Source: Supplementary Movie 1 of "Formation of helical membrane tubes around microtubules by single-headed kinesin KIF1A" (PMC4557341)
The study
The authors use a cell-free system of purified parts to test how KIF1A motors act on membrane as a group. Giant unilamellar vesicles (GUVs) settle on a coverslip coated with taxol-stabilised microtubules. A truncated, monomeric KIF1A (residues 1-382), labelled with biotin, is linked through streptavidin to a small fraction of biotinylated lipids in the vesicle membrane. ATP is then added.

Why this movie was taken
It is an example of the membrane tube-pulling assay. TIRF microscopy, one panel, greyscale: the signal is lipid fluorescence (rhodamine-labelled lipid, 0.1 mol%). Motors carry no fluorescent label here, and microtubules are not shown in this channel. The biotinylated lipid fraction used for this movie is not stated (0.01-1 mol% across the study). Images are 2 s apart; the caption gives playback as 10x speed. No clock or scale bar is visible in the frames shown; camera resolution is given as 158 nm, probably per pixel.

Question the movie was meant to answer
What happens over time to the membrane of a vesicle carrying these motors on microtubules, in extent, shape and pattern of brightness?

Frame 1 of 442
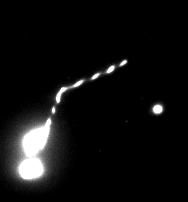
Monomeric KIF1A motors, tied to the vesicle's lipids through biotin and streptavidin, move along coverslip-bound microtubules using ATP and drag the fluid bilayer after them. From other work, a lone KIF1A monomer moves by biased Brownian motion (PMC7913626), and drawing a membrane tube takes roughly piconewtons to tens of piconewtons, set by bending stiffness and tension, which is probably more than one such motor sustains. The assay therefore tests whether many such motors, free to diffuse in the membrane and gather at a tip, can share that load. Only lipid is visible, so motors and tracks must be inferred.

Pulling has evidently begun before this frame: the upper of two touching membrane bodies is drawn into a teardrop whose point continues as a long tube, the shape expected of a vesicle under a localised pull. The tube turns sharply once and then runs nearly straight, so it probably follows one microtubule and then a crossing one. Its lipid is uneven, with elongated swellings joined by thin, dim necks. Beyond the bend the swellings all lean the same way, roughly 10-15 degrees off the tube's axis. Symmetrical pearls of wider membrane need not lean, so a narrower tube coiled around its microtubule, bright where each turn comes near the glass, is a serious alternative. The vesicle is saturated, so its lipid content cannot be compared with the tube's. A separate round vesicle has no tube, so it shows no sign of effective pulling.

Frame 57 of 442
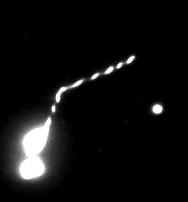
KIF1A motors keep pulling, and the tube lengthens by roughly a tenth in about 112 s, entirely at its far end. The older swellings and the bend hold nearly fixed positions, so the tube is not sliding along bodily. Lipid from the vesicle probably flows through the tube to supply the growing tip, though the saturated vesicle shows no measurable loss.

The tip advances in stages. The end swelling first stretches forward, then a thin, dim tubule extends ahead of it, and this fills into a new swelling. The new swelling then enlarges while the one behind it shrinks, which suggests that membrane and enclosed fluid pass between connected swellings. Motors gathered at the front probably draw the narrow tubule, and the wider membrane follows. The new swelling leans off the tube's axis like the older ones, however, so a fresh turn of a coil coming down toward the glass could also look like filling, and this sequence alone does not prove a change in tube width. The isolated vesicle still forms no tube.

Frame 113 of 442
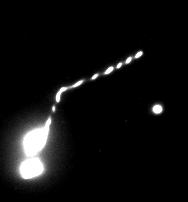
KIF1A motors probably repeat the staged advance described earlier, adding one more swelling at the far end and lengthening the tube by a bit under a tenth in about 112 s. The leading membrane first emerges as a dim, thin tubule ahead of the old end swelling and creeps forward for roughly a minute. Over the last 40 s or so it fills into a bright bulb and then a full swelling. The former end swelling becomes an interior one, rounding slightly and settling back, as if released from direct pull.

The repeat strengthens the idea that motors gathered at the tip draw a narrow tubule before more membrane and fluid follow. The last four swellings are now nearly evenly spaced and lean to the same side, so the pattern may reflect a recurring grow-and-fill cycle, a pearling instability, or successive turns of a tube wound around the microtubule; the shared lean is easiest to explain by winding. Older swellings and the bend stay put, so growth remains confined to the tip. The isolated vesicle is unchanged.

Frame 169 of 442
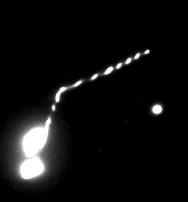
KIF1A motors probably drive a third round of the grow-and-fill cycle, but net growth is smaller: the tube gains roughly 6% of its length in about 112 s. The end swelling first narrows to a point, and by about a minute a faint tubule projects ahead of it. A small bulb then appears at the tubule's tip and brightens with only slow further advance. Motors at the tip therefore seem to extend a narrow membrane tubule before much lipid accumulates there.

Meanwhile, the former end swelling shrinks and its centre shifts slightly back toward the vesicle, as if it shares contents with the new bulb and relaxes once pulling moves ahead of it. The new bulb sits at nearly the same spacing as the preceding swellings, which favours a preferred repeat length, either a pearling wavelength or the pitch of a coil, over random motor pauses. The slower gain could reflect rising membrane tension, drag or fewer engaged motors, which lipid signal alone cannot distinguish. The older swellings and bend stay in place, the largest one unevenly spaced from its neighbours, as if held locally. The isolated vesicle stays round.

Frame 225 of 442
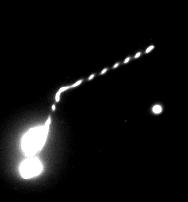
The tube suddenly slips and straightens between two consecutive images, about 12-14 s into this interval, probably because one or more local attachments let go. Within that single 2 s step the inner swellings jump back toward the vesicle, the largest moving farthest, by about a third of the spacing, and the whole outer segment shifts to one side, most in its middle. Crowded, uneven swellings become nearly evenly spaced, slightly wider apart, and then hold their places along the tube. Their number is unchanged, and the tip does not retract.

The swellings had been still and steady; from this step on they flicker together from one image to the next by about a fifth in brightness, several times more than before, while the isolated vesicle does not. A span freed from the glass or from a second microtubule would bob in the TIRF layer this way. Even spacing after release suggests that local holds had distorted a regular pattern set by pearling or winding. A sudden jump in tension is also possible.

KIF1A motors meanwhile probably keep drawing out the tip, adding about 5% to the tube's length in 112 s. No new swelling separates; the end bulb fills, elongates and creeps forward. The dim neck beside the bend only fluctuates. The isolated vesicle remains tubeless.

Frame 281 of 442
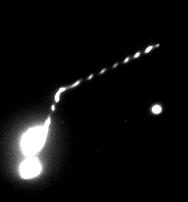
KIF1A motors probably start another grow-and-fill cycle, again at a slow pace: the tube gains about 4-5% of its length in 112 s. A dim, thin tubule emerges ahead of the end swelling by about 40 s and creeps forward. By the end it carries a small, faint bulb at its tip. The parent swelling stays large and bright, so little of its content has yet passed into the new bulb. This again fits motors gathered at the tip drawing a narrow tubule first, with more membrane and fluid following.

The interior swellings keep their positions along the tube, so the even pattern is stable while the tip advances. They continue to flicker together from image to image, by about a fifth around a steady average and with no lasting trend; the last image happens to catch an especially dim moment. Changes this fast and reversible are probably small changes in height above the glass rather than lipid loss, as expected of a span that came loose in the previous interval. Brightness in any one swelling is therefore a weak guide to its membrane content. The isolated vesicle remains tubeless.

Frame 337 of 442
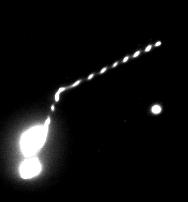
KIF1A motors probably bring the tube into the filling phase of the cycle begun last time, with very little net advance: the tip gains only about 2% of the tube's length in 112 s, the smallest gain so far. The faint bulb at the tip brightens steadily and elongates into a full swelling, while the parent swelling behind it becomes shorter and a dim neck comes to separate them. Lipid and enclosed fluid therefore probably pass forward into the new bulb, part of the supply coming from its neighbour. The slow advance fits motors near stall, as rising tension or drag would produce, but too few engaged motors or an obstacle would look the same.

The middle swellings are bright again in the next image and go on flickering in place, so the loosened span keeps bobbing near the glass. It also drifts slightly further sideways, so it may be held at only a few points. The short neck just beyond the bend behaves differently: over roughly the first 75 s it fades to about half its brightness and does not recover. That lasting change fits a neck that has thinned under tension or has lifted away from the glass. The isolated vesicle remains tubeless.

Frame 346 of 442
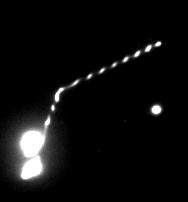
The vesicle suddenly stops yielding to the pull as a broad cone and rounds up, leaving only a thin tubule to connect it to the tube. It keeps its teardrop shape for the first 12 s or so, then loses most of it within about 4 s and continues rounding to the end. The swelling at the old cone's point stays put, so the membrane there is probably still held by motors or another attachment. The tip does not advance and the distant pearls move little, so a new pull at the front is an unlikely trigger.

A wide neck collapsing to a narrow one fits a rise in membrane tension, or release of motors or adhesions that held the cone near the glass. The touching lower body becomes angular over the same seconds, with a corner toward its neighbour, suggesting that the two are mechanically coupled or settling together on the surface. Where the cone's membrane went cannot be measured in the saturated vesicle.

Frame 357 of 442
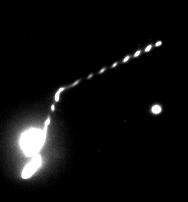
The two touching membrane bodies keep changing shape together, while motor pulling at the tip yields no clear advance over about 22 s. The lower body steadily loses its broad, angular flank and slims into an oblique ellipse, one end still against its neighbour. The upper vesicle's outline meanwhile expands modestly, mostly toward the tube. Membrane and fluid may be passing from the lower body into the upper one through a shared connection, with tension flattening the lower body's corners. Release of the lower body's adhesion to the glass, or settling of the upper one, would look much the same, and saturation hides any lipid transfer.

A faint arm reaches out from the lower body, near the junction, in a single image at about 20 s and has faded by the next. A projection that appears whole and vanishes within 2 s has probably dipped toward the glass and risen again, so the lower body may carry a protrusion that mostly lies above the TIRF layer.

The thin tubule between vesicle and tube brightens within about 4 s and ends thicker. The collapsed neck has therefore partly refilled or come closer to the glass, so the earlier narrowing was not a lasting pinch-off. The middle swellings only flicker in place, and the isolated vesicle is unchanged.

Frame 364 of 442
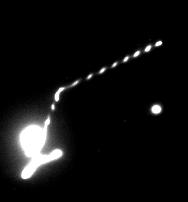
A side arm of membrane comes down against the glass from the lower body, close to where it meets the upper vesicle, in the same place as the brief glimpse a few seconds earlier. Its full reach is faintly visible within about 4 s, brightens for an image, and fades again at about 8 s. It then turns bright along its whole length within 2 s, and its base dims and recovers over the next two images. The arm's tip barely advances after that, so an existing floppy protrusion has probably dropped into the thin TIRF layer and is still bobbing there. A tube drawn out by KIF1A motors should lengthen from its base. Motors on the arm may have caught a microtubule and helped hold it down, but rapid inflow of lipid is not excluded.

The lower body keeps slimming, while the upper vesicle bulges away from it and tapers toward the junction. That strengthens the idea of one continuous, rearranging membrane, though saturation hides the join. The main tube's tip makes no clear advance, and its swellings only flicker.

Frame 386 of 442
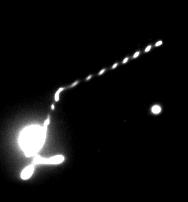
The membrane where the two vesicles and the side arm meet is being remodelled into narrow necks, while KIF1A motors gain no clear ground at the main tube's tip over about 44 s. The lower body's attachment thins, recovers and thins again, leaving the body a compact teardrop on a slender stalk. The junction to the upper vesicle also narrows. The upper vesicle's outline grows slightly, as expected if tension drives membrane and fluid into it, although saturation hides any transfer and changing contact with the glass could do the same.

The side arm stays bright and swings steadily about its base, its tip moving mostly sideways and only slightly outward. This favours a floppy, pre-existing protrusion and weakens the idea that motors hold its tip on one microtubule, though a shaft settling along a track remains possible. The main tube's middle pearls shift slightly sideways while tip and bend stay put, again suggesting few attachment points.

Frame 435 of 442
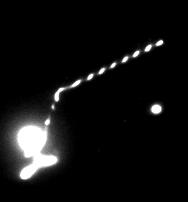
The side arm draws in toward its junction and then partly reaches out again, instead of extending steadily as a motor-pulled tube should. Its shaft briefly thins in the middle within about 16 s, leaving a bulb at the end. Between about 28 and 40 s the arm shortens by roughly 40% and tapers to a point. It then recovers about half of the lost reach by about 52 s, now as a thick, blunt arm on a wide base, and shortens slightly again later. Membrane tension drawing fluid and lipid back into the junction could explain the shortening, although the tapering, dim end fits a tip lifting from the glass and then settling back. The lower body's stalk also refills and broadens, so the narrow necks described last time were temporary.

Between about 40 and 48 s, as the arm reaches out again, the upper vesicle rounds back from the main tube, leaving the swelling at the old cone's point joined only by a dim, thin tubule. The shared timing supports mechanical coupling between the bodies. That swelling hardly moves, again pointing to a local attachment. KIF1A motors gain at most about 1% at the tip, consistent with near stall. The middle swellings keep flickering in place, and the isolated vesicle remains tubeless.

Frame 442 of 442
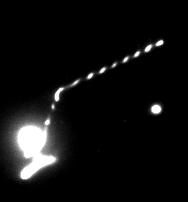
KIF1A motors make no measurable headway in these last 14 s, and the tube sways between its held parts. The middle pearls fade together to a minimum at about 8 s and are bright again by 12 s, after which one dims alone, while the end swelling and bend stay bright and in place. Lipid could hardly leave and return so evenly, so the span is probably lifting out of the thin TIRF layer and dropping back, like a slack string held near its ends. The inner pearls also sit slightly to one side by the end. Motors engaged near the tip probably still hold it against the membrane's recoil, since it does not retract.

The angle between the lower body and side arm fills in somewhat, consistent with membrane merging back into the junction. Across the movie, growth at the tip slowed almost to zero, as expected if pulling force came to balance rising tension or drag, though motor loss or a blocked track remains possible. The isolated vesicle never formed a tube.

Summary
In this assay, monomeric KIF1A motors linked to lipids move along microtubules using ATP and pull the vesicle membrane. One such motor is weak, so many probably share the load at the tip. One vesicle is already a teardrop with a bent, beaded tube at 0 s. The tube grows only at its far end, by about 40-45% in 882 s, and the swellings beyond the bend rise from four to eight, all leaning the same way off the tube's axis. Each new one starts as a dim, thin tubule ahead of the old tip, then fills. By 336 s the tube is about a quarter longer, but after 672 s it barely advances. At about 350 s, within one 2 s step, the inner swellings jump toward the vesicle, the span shifts sideways and straightens, and the swellings become evenly spaced; from then on the span flickers. Near 690 s the vesicle abruptly rounds up. A side arm from the touching lower body is glimpsed at 710 s and bright by 722 s; it later shortens and tapers, then partly reaches out again. The tip never visibly retracts, so motors or another attachment probably hold it.

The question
The membrane is drawn into a tube that lengthens at its tip, slows nearly to a halt, and carries bright swellings joined by dim necks. Frames 1, 169, 337 and 442 show the extension and growing number of swellings; frames 337, 364 and 442 show the vesicle changing from teardrop to rounder body beside a side arm. The movie answers clearly for extent and overall shape, and partly for brightness. The swellings may be pearls of wider membrane, or turns of a narrower tube wound around the microtubule that brighten near the glass; their shared lean favours winding, but TIRF alone does not settle it, and the vesicle is saturated. Collective KIF1A pulling is the likely cause, but with motors and microtubules unseen and no motor-free or ATP-free control, this movie alone does not prove it.

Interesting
First, the swellings lean consistently to one side, before and after they are respaced. Winding around the microtubule explains this more simply than symmetrical pearls. The lean is clear; the cause is moderately likely. Imaging lipid and labelled microtubules together in three dimensions would test it.

Second, the tube slips and straightens within 2 s at about 350 s, and its flicker then rises several-fold. Release of local attachments is more likely than a slow redistribution of lipid, though a tension jump is possible. The event is clear; the cause is moderately likely. Imaging labelled motors and tracks at higher speed would show what let go.

Third, the tip repeatedly extends as a dim tubule that fills later, sometimes as the swelling behind shrinks. Motors may extend membrane faster than lipid and fluid follow. I am fairly confident of the sequence, less so of the flow. Bleaching lipid in one swelling, with a soluble dye inside the vesicle and a height-independent view, would test it.

Fourth, the vesicle rounds up within seconds near 690 s, before the side arm appears, and again near 820 s, without tip retraction. Released adhesion or a tension jump, shared through a connection between the bodies, could explain this; confidence is low. Unsaturated confocal imaging, with one body bleached, would show whether they share membrane.

